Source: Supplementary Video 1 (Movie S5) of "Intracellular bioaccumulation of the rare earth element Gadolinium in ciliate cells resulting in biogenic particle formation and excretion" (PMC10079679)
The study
The authors add dissolved salts of gadolinium (Gd), a rare earth metal, to cultures of this single-celled ciliate and use light microscopy, electron microscopy and chemical analysis to ask how the cells deal with the metal.

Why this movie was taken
It is the live recording that goes with a time series of cells viewed at set times after Gd was added. It shows one T. pyriformis cell (strain 1630/1W) 5 h after treatment with 0.5 mM GdCl3 in 1% PPY medium (proteose peptone and yeast extract). Single panel, phase contrast, no fluorescent marker; grey levels reflect optical differences only. In the paper's preparations, cells are pressed flat under the cover glass, which holds them still. In its images the paper labels an oral region near the anterior end, a nucleus, and a contractile vacuole near the posterior end; food vacuoles also occur. The clock at top left runs from 00:00 to 00:18, in seconds. Scale bar 25 µm.

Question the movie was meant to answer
What do a Gd-treated cell and its contents do over some seconds, 5 h after treatment?

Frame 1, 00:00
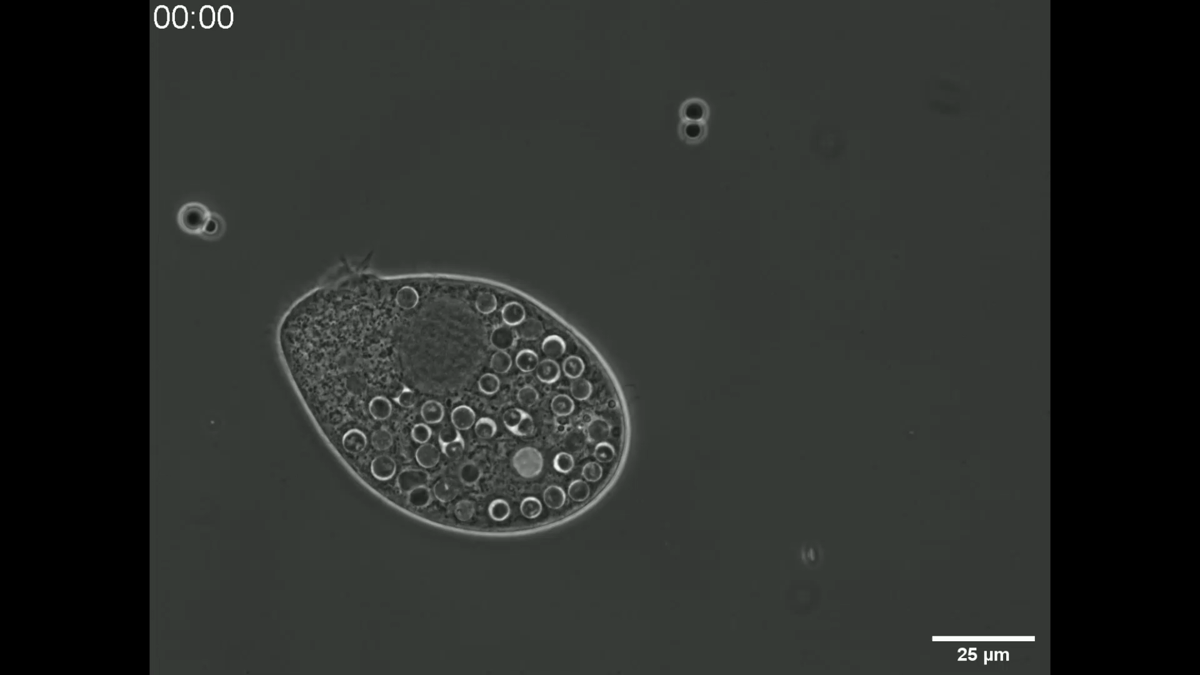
This is a single Tetrahymena pyriformis, a ciliate that normally feeds by sweeping particles and fluid into an anterior oral apparatus. Food vacuoles pinch off at its base, acidify, fuse with lysosomes as they circulate, and finally empty their residue at the cytoproct near the posterior end. Separately, the contractile vacuole collects excess water and expels it. The experiment asks what this traffic does with dissolved Gd, a trivalent ion that in other systems blocks calcium channels and precipitates readily with phosphate.

Five hours into exposure, the cell is intact and packed with vacuoles. Oral cilia project at the anterior margin, and the large granular body behind them is the macronucleus. About forty round compartments, mostly 5–6 µm across, crowd the middle and posterior cytoplasm, while the anterior is finely granular. Many hold a dense sphere outlined by a bright rim or crescent of fluid, and a few enclose two spheres, suggesting that contents have condensed or that vacuoles have fused. They are probably food vacuoles concentrating Gd with medium components, though phase contrast cannot identify the metal. The uniform pale disc toward the posterior is probably the filling contractile vacuole. Similar paired spheres lie free outside, perhaps egested earlier, but their origin is not shown.

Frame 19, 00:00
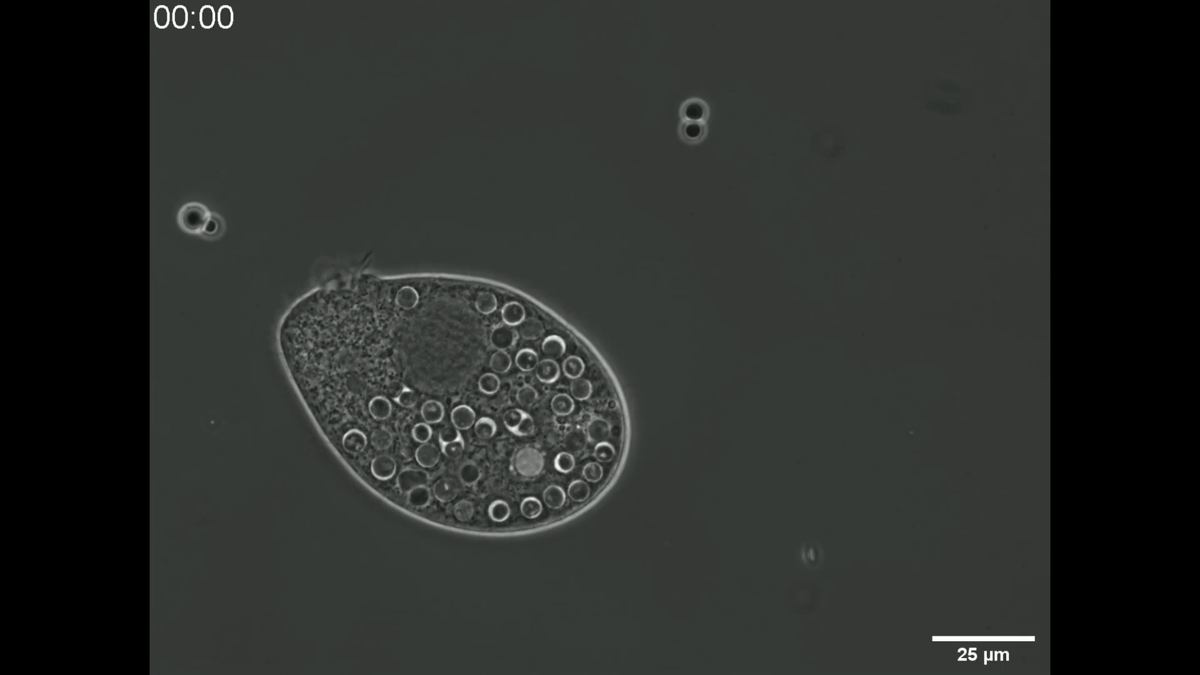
The cell is alive and its motor machinery still works. In under a second the cilia at the oral region change posture from frame to frame, at first splayed and then partly blurred into a moving tuft, so dynein is still driving the axonemes with ATP after 5 h in Gd. This beat normally sweeps medium into the oral cavity, but no new food vacuole forms here. It also says little about calcium channels, since in ciliates calcium entry mainly sets beat direction rather than powering the beat.

The contractile vacuole, still about 7–8 µm across, loses its smooth outline and gains a beaded margin with small pale spots around it. This may be membrane tension changing just before expulsion, or feeder vesicles and tubules swelling against the bladder; a slight focus change could contribute. It has not emptied.

The dense food vacuoles stay essentially in place, so cytoplasmic streaming is negligible over this interval, perhaps partly because the cell is flattened.

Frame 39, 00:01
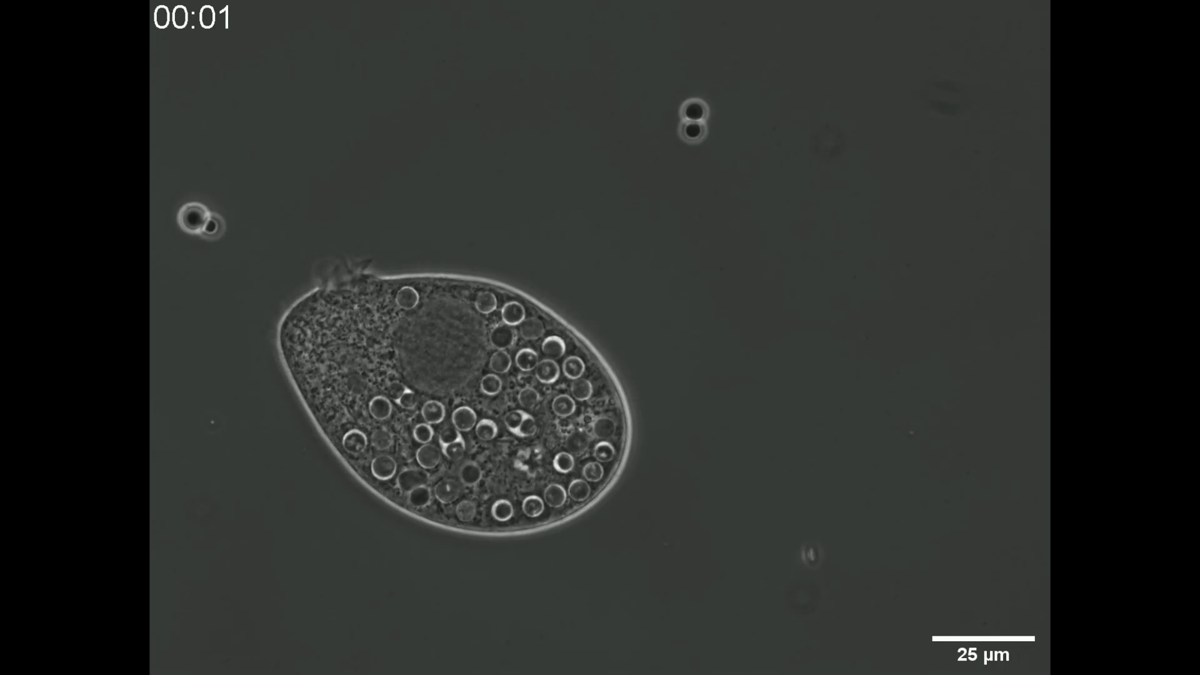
The contractile vacuole has just expelled its contents. Its pale, filled bladder persists, then collapses within a small fraction of a second, leaving a rosette of small bright lobes around the same spot. A sphere of that size holds roughly 0.2 pL. The escaping fluid is not visible, but so abrupt a loss fits opening of the bladder to the outside through its pore. In ciliates the bladder membrane fuses at the pore, and membrane tension and cytoplasmic pressure are thought to drive the fluid out; flattening might add to that pressure.

The lobes are probably ampullae of the spongiome, the membrane network that collects water. They become more distinct after the collapse, suggesting that fluid collection continues, though no new bladder has formed. This supports the earlier reading of the beaded margin as swelling feeder compartments.

Osmoregulatory discharge therefore still works after 5 h in Gd. Most food vacuoles barely shift, but about 0.4 s after the collapse the cell twitches and one vacuole near the posterior end steps about 1.4 µm toward the margin, stopping short of it. None empties, so this is water expulsion, not egestion. The oral cilia keep beating.

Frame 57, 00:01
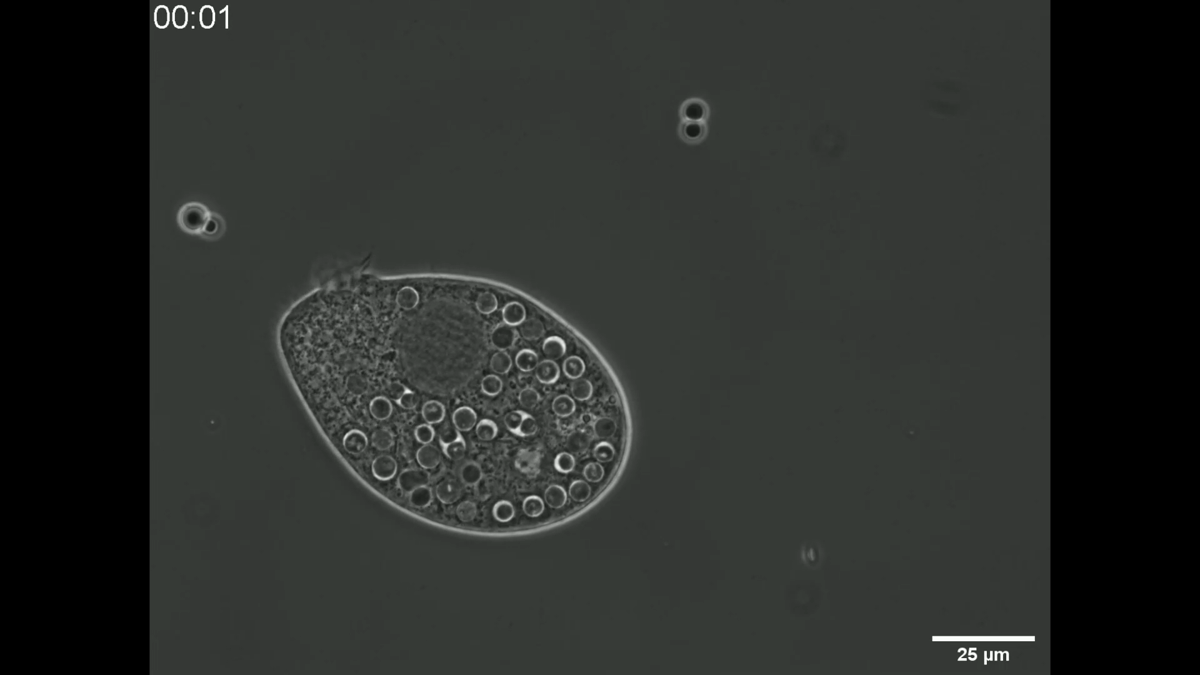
The contractile vacuole is already rebuilding its bladder, about a second after discharge. The separate bright lobes persist for roughly half a second, then swell, close the dark gaps between them and gradually merge into one irregular, pale patch about 7 µm across, at the same site as the old bladder. Its edge is still scalloped and dark strands still cross it, so the lobes have not yet rounded up into a single smooth compartment.

This strengthens the reading of the lobes as fluid-filled ampullae. So fast a return probably reflects fluid already held in the spongiome draining and fusing into the bladder, more than newly collected water. In other ciliates, proton pumps (V-ATPases) energize that collection; they are not visible here. Retained fluid also implies that the pore has resealed.

The slower merging, against the abrupt collapse, fits repeated membrane fusion. The food vacuoles barely shift and none empties, while the oral cilia keep beating.

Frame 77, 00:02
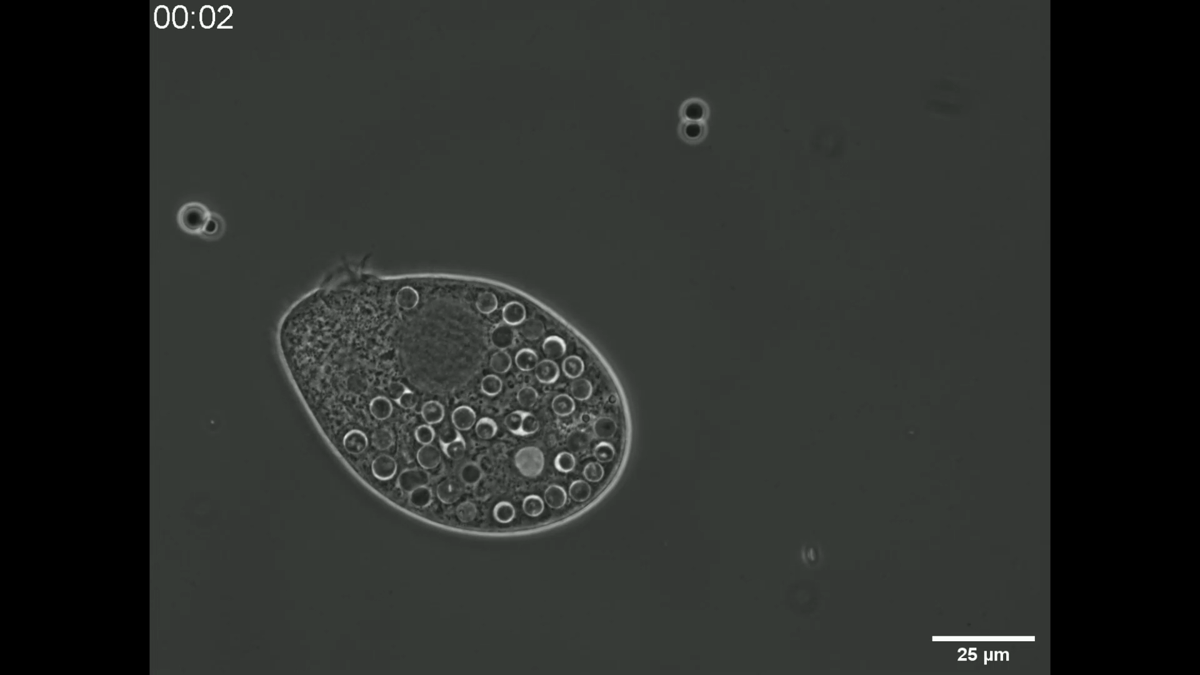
The contractile vacuole has finished reassembling: the merged ampullae have become one smooth, round bladder about 7.6 µm across, roughly 1.5 s after discharge. The internal strands fade first and the scalloped edge smooths last, the order expected if membrane partitions open by fusion and tension then pulls the joined compartment toward a sphere.

The bladder is already as wide as before expulsion, which strengthens the idea that the spongiome supplied stored fluid. Its depth is unseen in this flattened cell, so equal width need not mean equal volume. If the store is now largely spent, further growth should be slower and depend on new water collection.

The cell has thus gone from expulsion to a rebuilt bladder after 5 h in Gd, so membrane fusion here still works. The oral cilia keep beating. The food vacuoles stay in place, with no egestion, though the paired spheres in one near the bladder seem to turn slightly, suggesting they are loose in its fluid.

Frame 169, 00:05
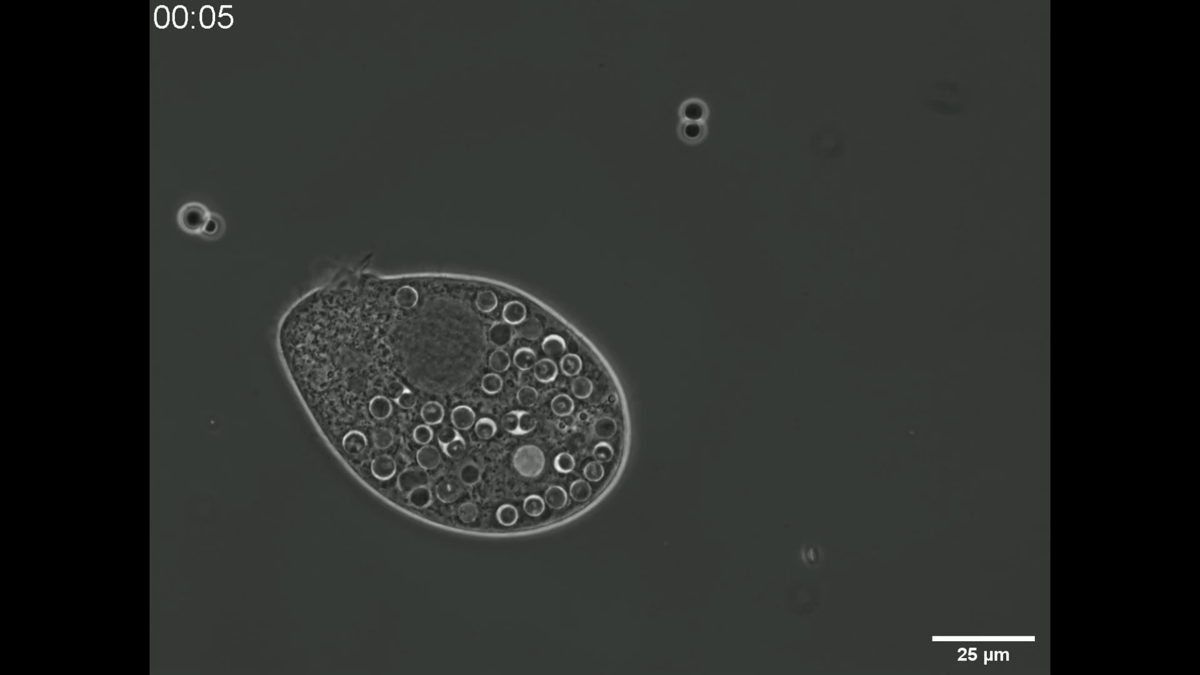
The contractile vacuole has completed a second full cycle, so the round bladder seen now is a new one. The previous bladder stayed smooth at first, then small bright lobes swelled around its rim for about 0.8 s. It then collapsed to a rosette whose lobes merged, lost their dark strands and rounded up again. This second discharge came about 3.0 s after the first.

The repeat makes a focus change an unlikely cause of the beaded margin. The ampullae probably refill while the bladder is still full, then pour their fluid in after discharge. I suggested that the store might be spent and growth slow; instead, the spongiome recharged fast enough to build an even slightly wider bladder, about 8 µm across. If each discharge is near 0.2 pL, output is roughly 4–5 pL per minute, though flattening makes this uncertain and compression may affect the pace.

Repeated discharge argues against osmoregulatory failure at 5 h, but without an untreated cell the effect of Gd on the rate is unknown. The food vacuoles keep their dense contents, with only slight shifts and no egestion.

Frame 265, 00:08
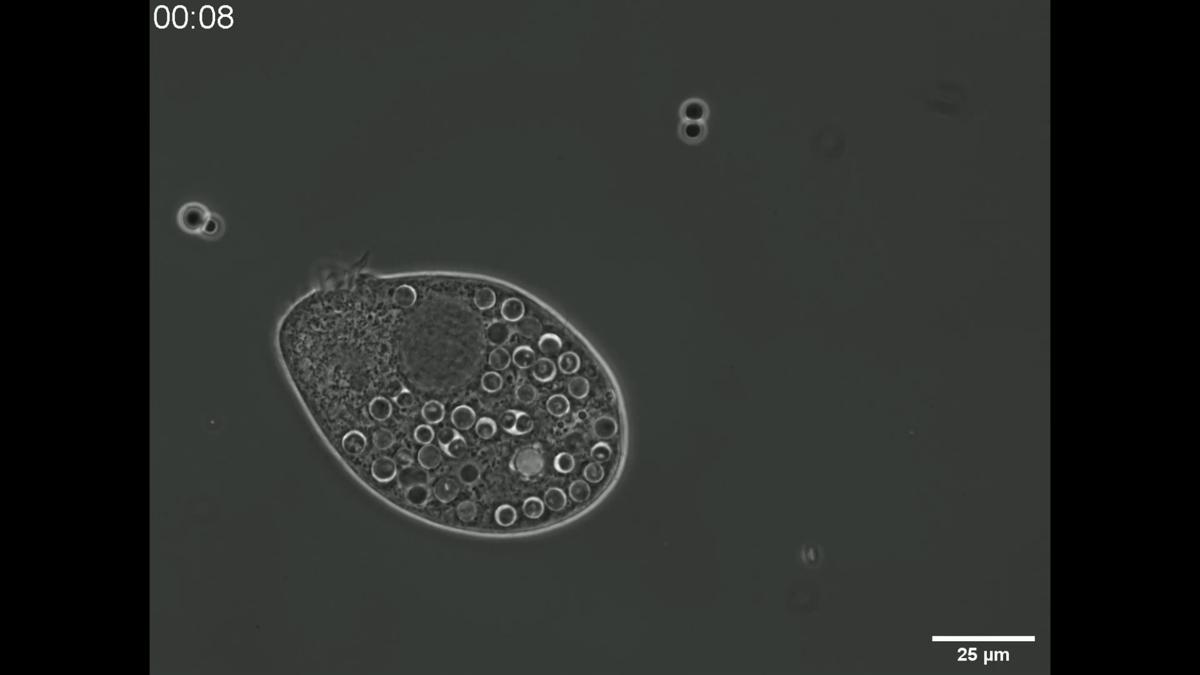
The contractile vacuole runs a third cycle in the same order and is already close to a fourth discharge. Its smooth bladder gained a beaded rim, collapsed to a rosette, re-formed from the merging lobes and became round. It now carries a ring of bright ampullae again. This discharge came about 2.5 s after the second, against 3.0 s before, so this looks like a sustained if slightly variable rhythm.

The lobes survive each collapse, and a dark gap separates many of them from the shrinking bladder, which suggests that the ampullae are sealed off before the pore opens. In Paramecium, the collecting canals are likewise known to disconnect before expulsion. Their later fusion probably reconnects them.

About 0.4 s after this discharge the cell also jerks roughly 1 µm toward its anterior, then partly relaxes, while free spheres nearby stay still. The posterior margin steps inward by about 0.7 µm and stays in, almost closing the gap to the food vacuole that had moved near it. That vacuole gains a bright rim on the facing side, probably as it is pressed toward the membrane. The cause of the jerk is not visible.

The oral cilia still beat, and food vacuoles neither form nor empty.

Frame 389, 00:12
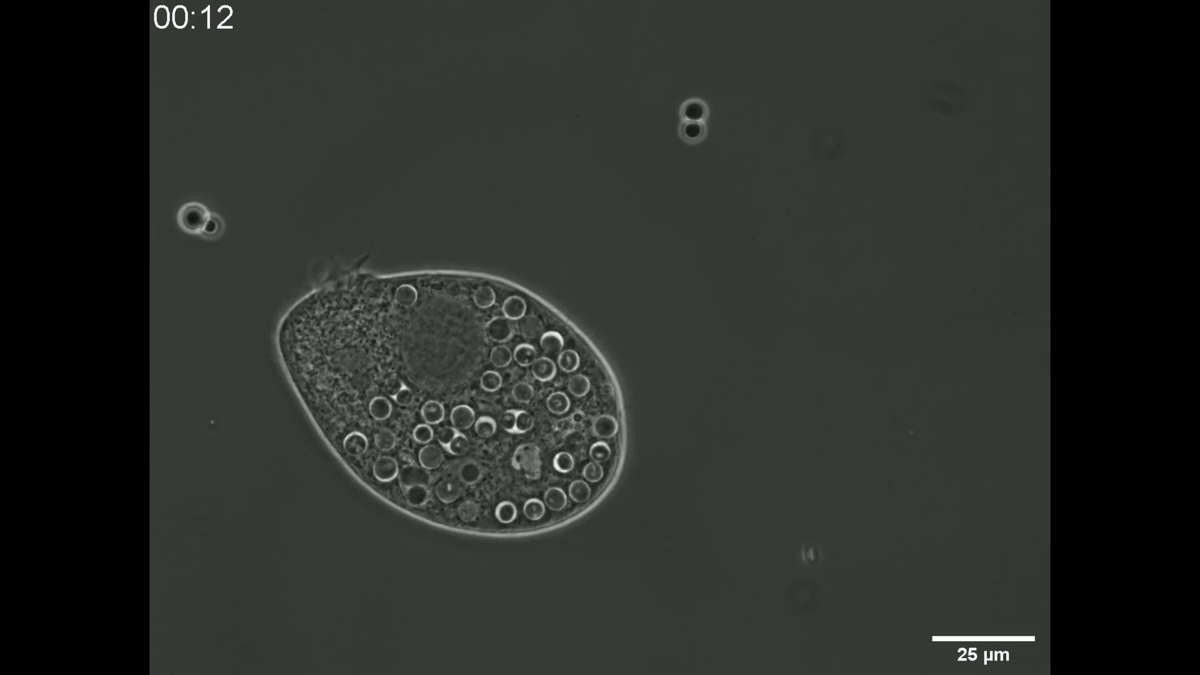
The contractile vacuole keeps its rhythm through a fourth and fifth discharge and is now rebuilding, with its ampullae merged into a notched, scalloped patch. About 2.7 s earlier it passed through nearly the same shape, so there is no clear sign of slowing. Within the cycle, collapse takes under about 0.3 s, whereas merging and rounding take roughly a second. The bladder then stays smooth briefly before ampullae swell again, first on one side and then around more of the rim.

The repeated notched shape suggests that ampullae reopen into the bladder from similar positions each time. In other work on Tetrahymena, microtubules anchor the vacuole near its pores, and such a scaffold could preserve this layout while the membrane collapses and re-forms.

The cell jerks forward again about 0.4 s after the fourth discharge, but not after the fifth, so a jerk does not follow every discharge. The posterior margin has crept a little farther inward, and the bright rim between it and the nearest food vacuole has thickened. No vacuole has emptied, and the oral cilia still move. Whether the expelled fluid carries any dissolved Gd cannot be seen here.

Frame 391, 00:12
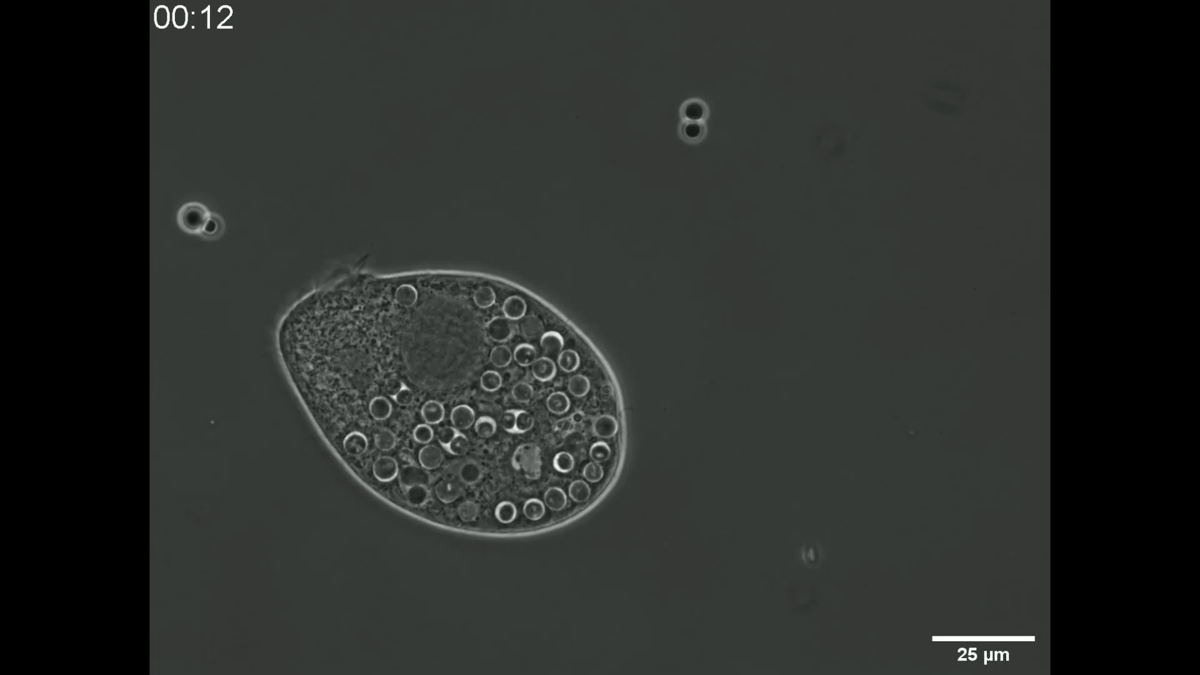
The oral cilia have moved on in their beat while almost nothing else in the cell has changed, so this step is too short to show much of the slower membrane traffic. The blurred part of the tuft, which had arched away from the cell, now lies closer to the anterior surface. A dark, pointed bundle beside it keeps nearly the same position; it is probably a group of cilia seen edge-on or caught at a similar beat phase, and one step cannot show that it is arrested. In other work, *Tetrahymena* cilia beat many times per second, so such a shift fits part of a stroke or several unresolved strokes.

The contractile vacuole is still a notched patch crossed by small dark gaps, with its ampullae only partly merged. That agrees with fusion and rounding taking roughly a second, and does not indicate a stall. The food vacuoles are unchanged.

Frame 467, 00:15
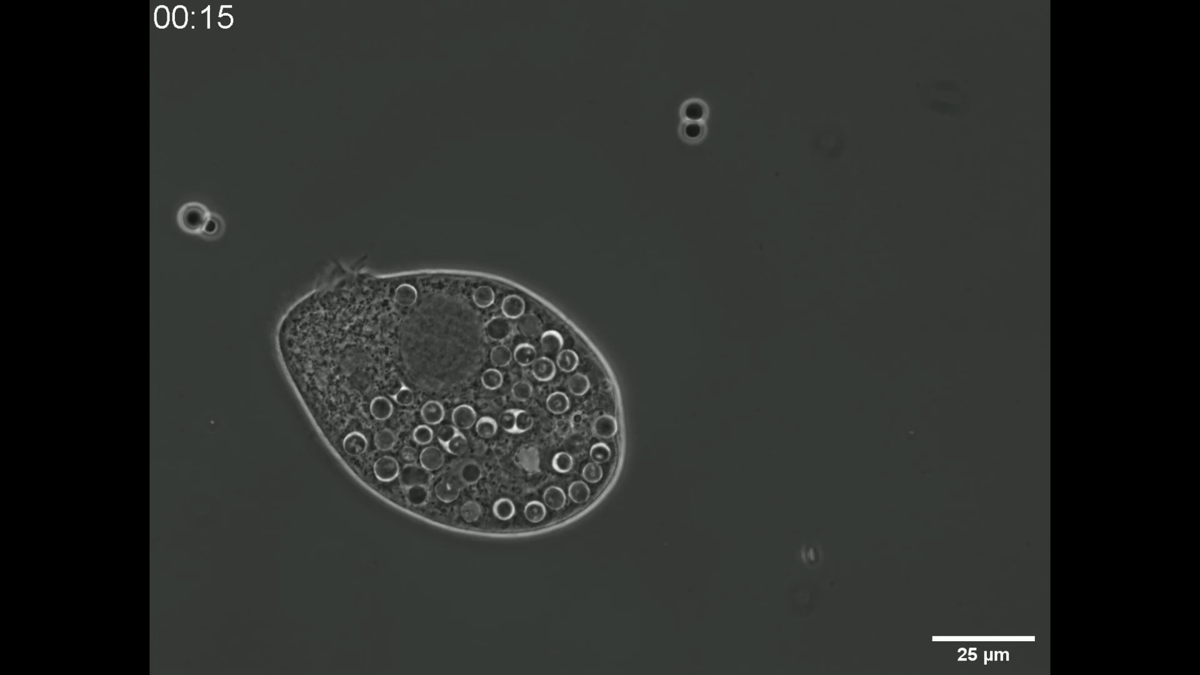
The contractile vacuole makes a sixth discharge, about 2.5 s after the fifth, and is already refilling. The notched patch first loses its dark gaps and becomes a smooth, round bladder about 8 µm across in under a second. The bladder holds that shape, gains a finely textured rim, then collapses abruptly to scattered bright lobes. These lobes are now merging into a new, irregular patch.

This patch tapers and lacks the deep notch seen at a similar stage before, which weakens my suggestion that ampullae reopen from fixed positions. The site of the vacuole is constant, but the order in which individual ampullae fuse probably varies from cycle to cycle. A scaffold near the pore could hold the site without dictating that order.

The oral cilia keep changing posture, alternately raised and splayed, and the food vacuoles retain their dense spheres. The posterior end, however, continues to flatten slowly: its margin draws inward by another 0.4 µm or so onto the nearest food vacuole, whose facing side is now flattened and brightly outlined. This could be preparation for egestion at the cytoproct, which lies near the posterior end in Tetrahymena (PMC10565251), but nothing has been released.

